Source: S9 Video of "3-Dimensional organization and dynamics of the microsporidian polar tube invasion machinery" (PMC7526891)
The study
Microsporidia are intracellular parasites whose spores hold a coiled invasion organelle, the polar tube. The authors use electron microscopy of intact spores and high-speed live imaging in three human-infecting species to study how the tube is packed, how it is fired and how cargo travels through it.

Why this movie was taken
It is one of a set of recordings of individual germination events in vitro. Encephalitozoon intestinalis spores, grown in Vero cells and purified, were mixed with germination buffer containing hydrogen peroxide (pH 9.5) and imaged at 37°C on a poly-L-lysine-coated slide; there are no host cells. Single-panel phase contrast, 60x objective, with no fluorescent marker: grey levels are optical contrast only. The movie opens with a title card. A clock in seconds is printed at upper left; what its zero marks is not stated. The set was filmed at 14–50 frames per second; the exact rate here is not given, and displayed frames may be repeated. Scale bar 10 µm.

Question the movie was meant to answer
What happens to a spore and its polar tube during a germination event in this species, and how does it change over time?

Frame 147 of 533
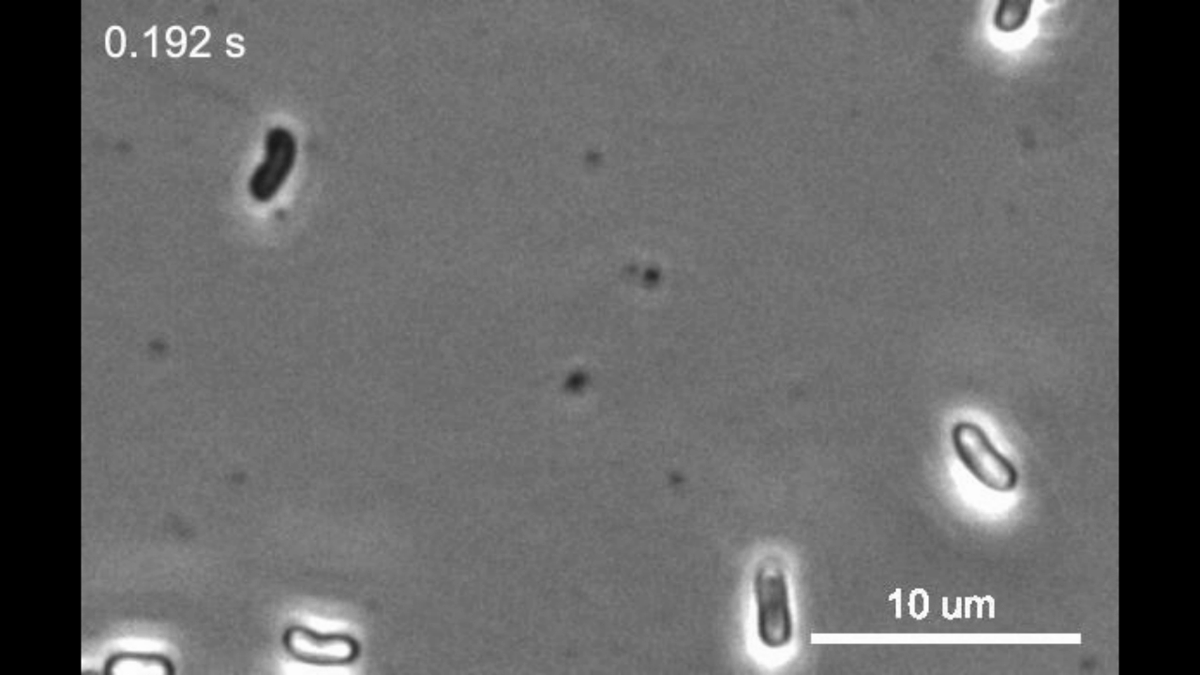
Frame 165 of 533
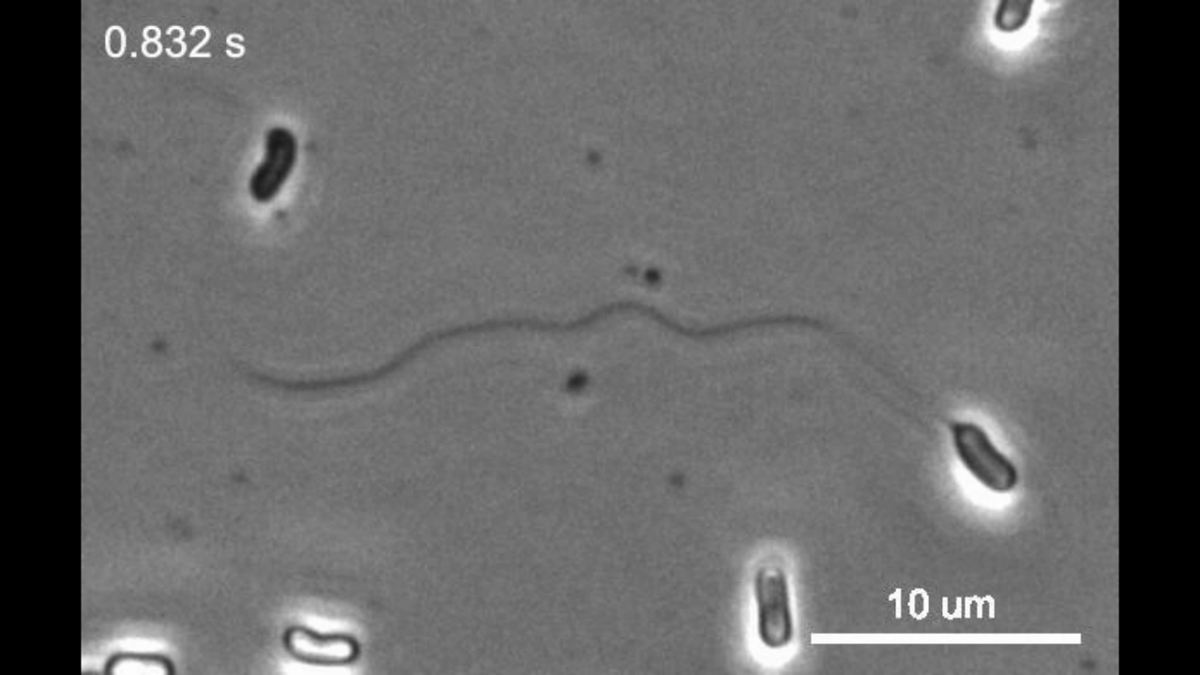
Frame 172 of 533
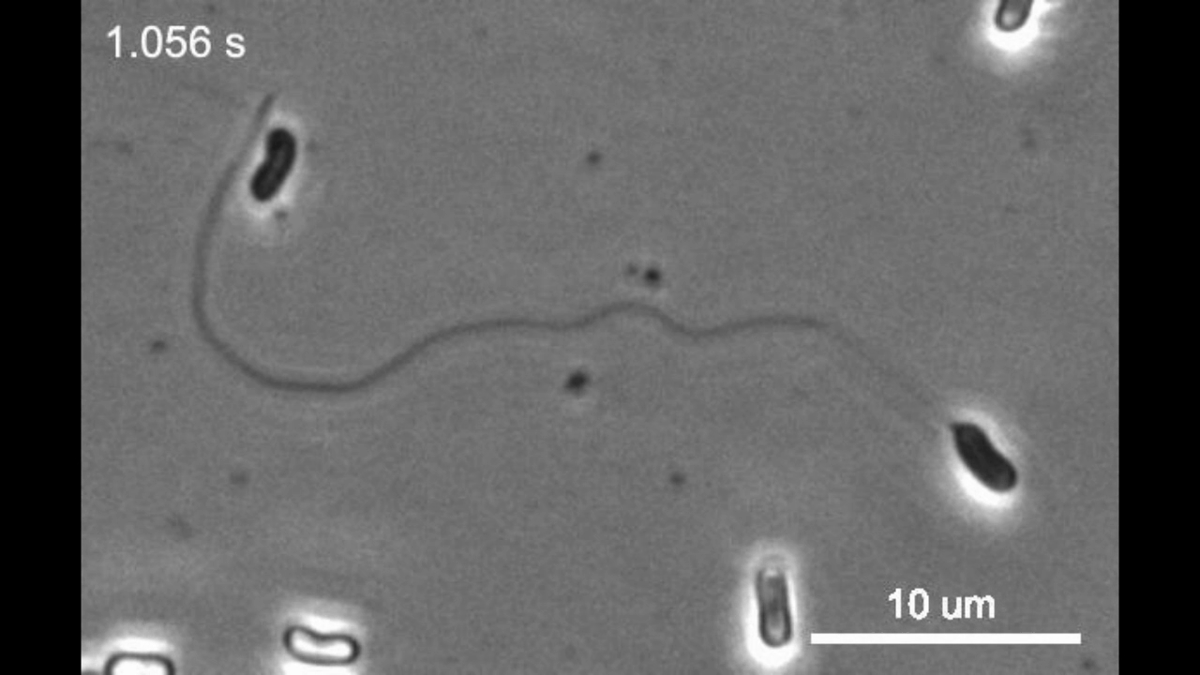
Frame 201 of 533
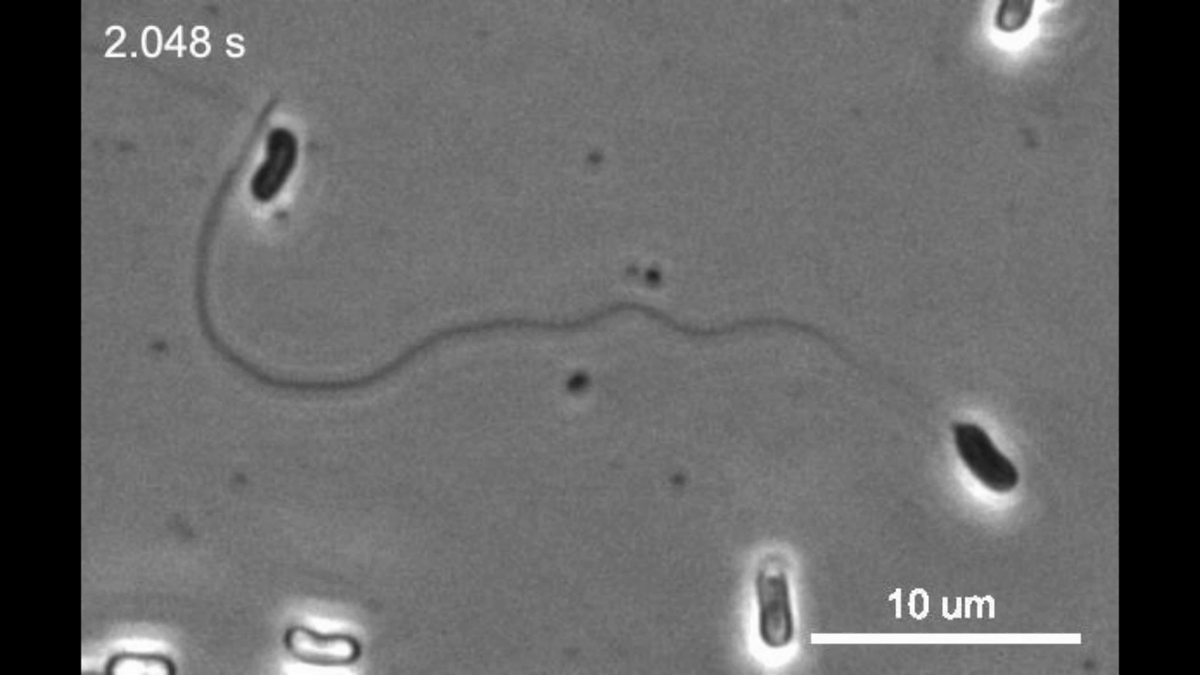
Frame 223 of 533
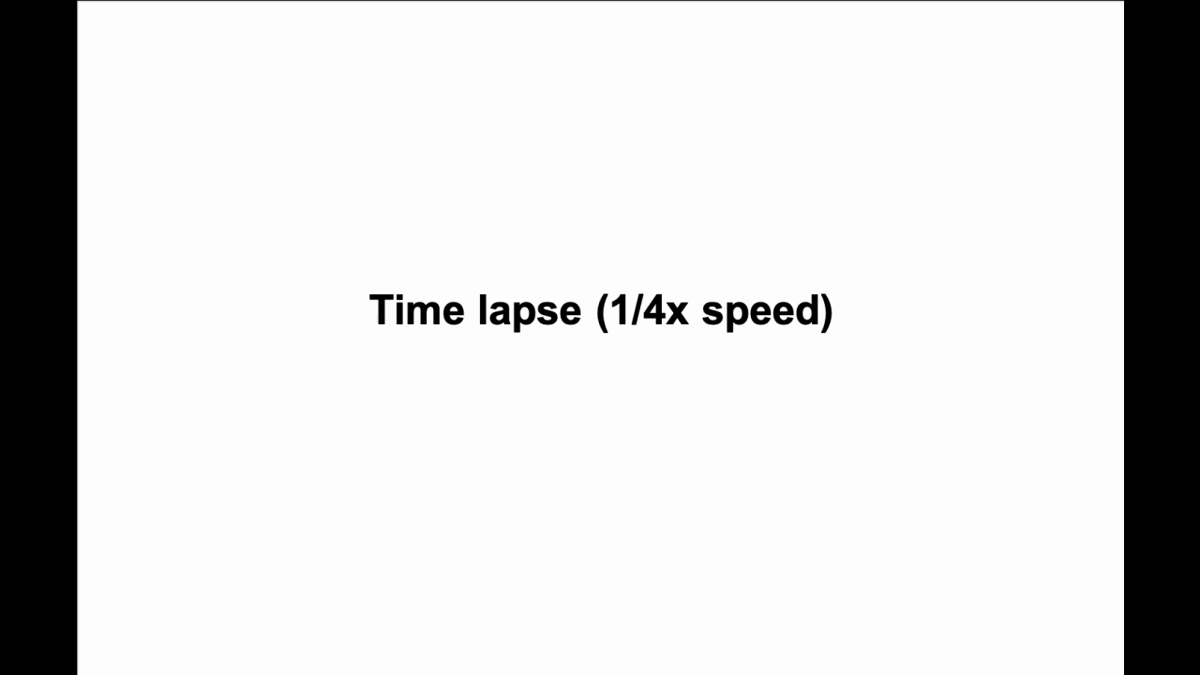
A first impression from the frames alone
A dense stretch moves along an already finished tube, then parks about 60% of the way along with no delivery. Seen: the tip has stopped near 40 µm by 0.896 s. A darker stretch advances from about 11 µm to 24–25 µm from the spore by 0.992 s, then stays put through 2.048 s. No droplet forms at the tip and the tube does not fade. Inference: tube extension and cargo movement are separable, and the second can fail alone. The halt is mid-tube rather than at the tip, which could mean lost driving pressure, a local constriction, or a closed distal end with compressed contents. The moving feature could also be a boundary in tube diameter or filling rather than the nucleus or sporoplasm.

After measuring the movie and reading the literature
Parasite cargo probably stalls inside its injection tube
In one failed firing of a microsporidian spore, a dense stretch that is probably the parasite's cargo runs along the already extended tube, brakes about two-thirds of the way along and is still there when the recording ends a second later, resembling a pause already described in a related species.

A microsporidian infects by firing a thin tube and pushing its cell contents through it. Supplementary Video 9 is one Encephalitozoon intestinalis firing that the authors call incomplete. The first reader saw a dense stretch move inside the finished tube and stop. It is there, in this single event. What it is made of, why it stops and whether it is ever released cannot be tested here: there is no dye, no focus series and no longer recording.

The tube reaches 39.7 of its final 39.9 µm by 0.896 s. In that frame a dark stretch lies at about 8-14 µm from the spore. Its front is near 19 µm one frame later and 22 µm after two, with excess darkness 5.8-6.8 times the noise. By 0.992 s it merges with a dark zone at 24-29 µm, 60-73% of the way along, which then remains for just over a second. The frames are distinct, and summing across a wider strip gives the same result, so sharper focus alone does not make the band.

Some measurements count against a simple parked packet. The parking place was already dark during firing. The tube as a whole was equally dark for one frame while extending. The tube behind the band stays slightly darker than before, and the far tube and tip darken slowly to the end. Slow filling, or some focus effect, may be mixed in.

One successful firing of the same species gives a contrast: a droplet appears at the tip and tube contrast roughly halves in the same frame. The failed tube shows neither, so it probably keeps its contents.

The best reading is cargo stopped between two stages of transport. In dyed Anncaliia algerae, nuclei run fast, brake, creep as a long streak and then jump out; the paper reports the pause in seven of seven such movies. A later eLife paper names this two-stage translocation and attributes the second stage to wall buckling or bubble formation; a review offers a closed tube end. An incomplete E. hellem movie showed no such band, though it was poorly sampled.

The source paper shows this event in S10 Fig but says only that such tubes show no cargo at the tip. The pause is known. What is left as new is one label-free example in another species, in a failed event, with about 8 µm of tracked motion after the tip stopped. That bears on what drives the first stage, since the eLife authors argue that cargo needs an extra push once extension ends. It rests on one event and three tracked frames: a new case of a known kind.

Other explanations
1. Change in tube filling, membrane content or diameter rather than a packet of nucleus/sporoplasm: about 25%. For: phase contrast cannot tell; filled and empty tubes differ in diameter in V. necatrix; tube behind the band stays 10-14% darker than before, and distal tube darkens slowly. Against: most of the excess is a bounded pulse, not a step.
2. Focus or tube height, including a travelling bend: about 10%. For: proximal tube is defocused; parking place already dark in f165-166. Against: ordered advance over three frames with a fixed tip; wide integrals darken too. Static focus may explain part of the parked darkness.
3. Unfired tube still moving inside the fired tube: about 3%. For: general darkness in f165 could be this. Against: tip is at 99% of final length when the band is at 8-14 µm.
4. Noise, compression or repeated frames: under 2%. Distinct frames, excess 5.8-6.8 SD.
Cause of halt (closed tip, lost pressure, local narrowing): cannot be separated with this movie.

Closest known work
PMC7526891 (source, opened): nearest. Same fast run, mid-tube pause and creep, with nuclear dye in A. algerae; differs in species and in the dye; the S11 movie ends in release.
PMC10942582 (eLife 2024, opened): calls this two-stage nuclear translocation, proposes wall buckling or bubble formation for stage two; 3 of 25 fully germinated spores were unbuckled and all 3 kept nuclei inside the spore. Says cargo cannot be pushed on once extension stops without extra mechanisms. No live failed event with cargo stalled mid-tube in the passages read.
PMC10381864 (review 2023, opened): pause about three-quarters along; closed distal end as one hypothesis.
PMC10931468 (PLoS Biol 2024, opened): filled and empty tubes; 9% of V. necatrix events ejected no sporoplasm and were excluded; no stalled position found.
PMC10865828 (mBio 2024, abstract only): polaroplast membrane passes through the tube.
Left as new: one label-free example in E. intestinalis, in an incomplete event, with motion after the tip stopped.

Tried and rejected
First scale was wrong because a bright spore halo joined the bar (32 µm tube); corrected in checks. First S5 trace had a spur giving a false gap at 10.7 µm; retraced in a check. S8 profiles show uneven but stable contrast and no moving band; tube movement and every-second-frame sampling make this weak negative evidence. In S11 the near-edge and area measures included a border artefact, so only the far edge is used. Loss of spore brightness begins before the band is visible, so it cannot time cargo entry. A travel of 'roughly 10 µm' was narrowed to about 8 µm directly tracked.

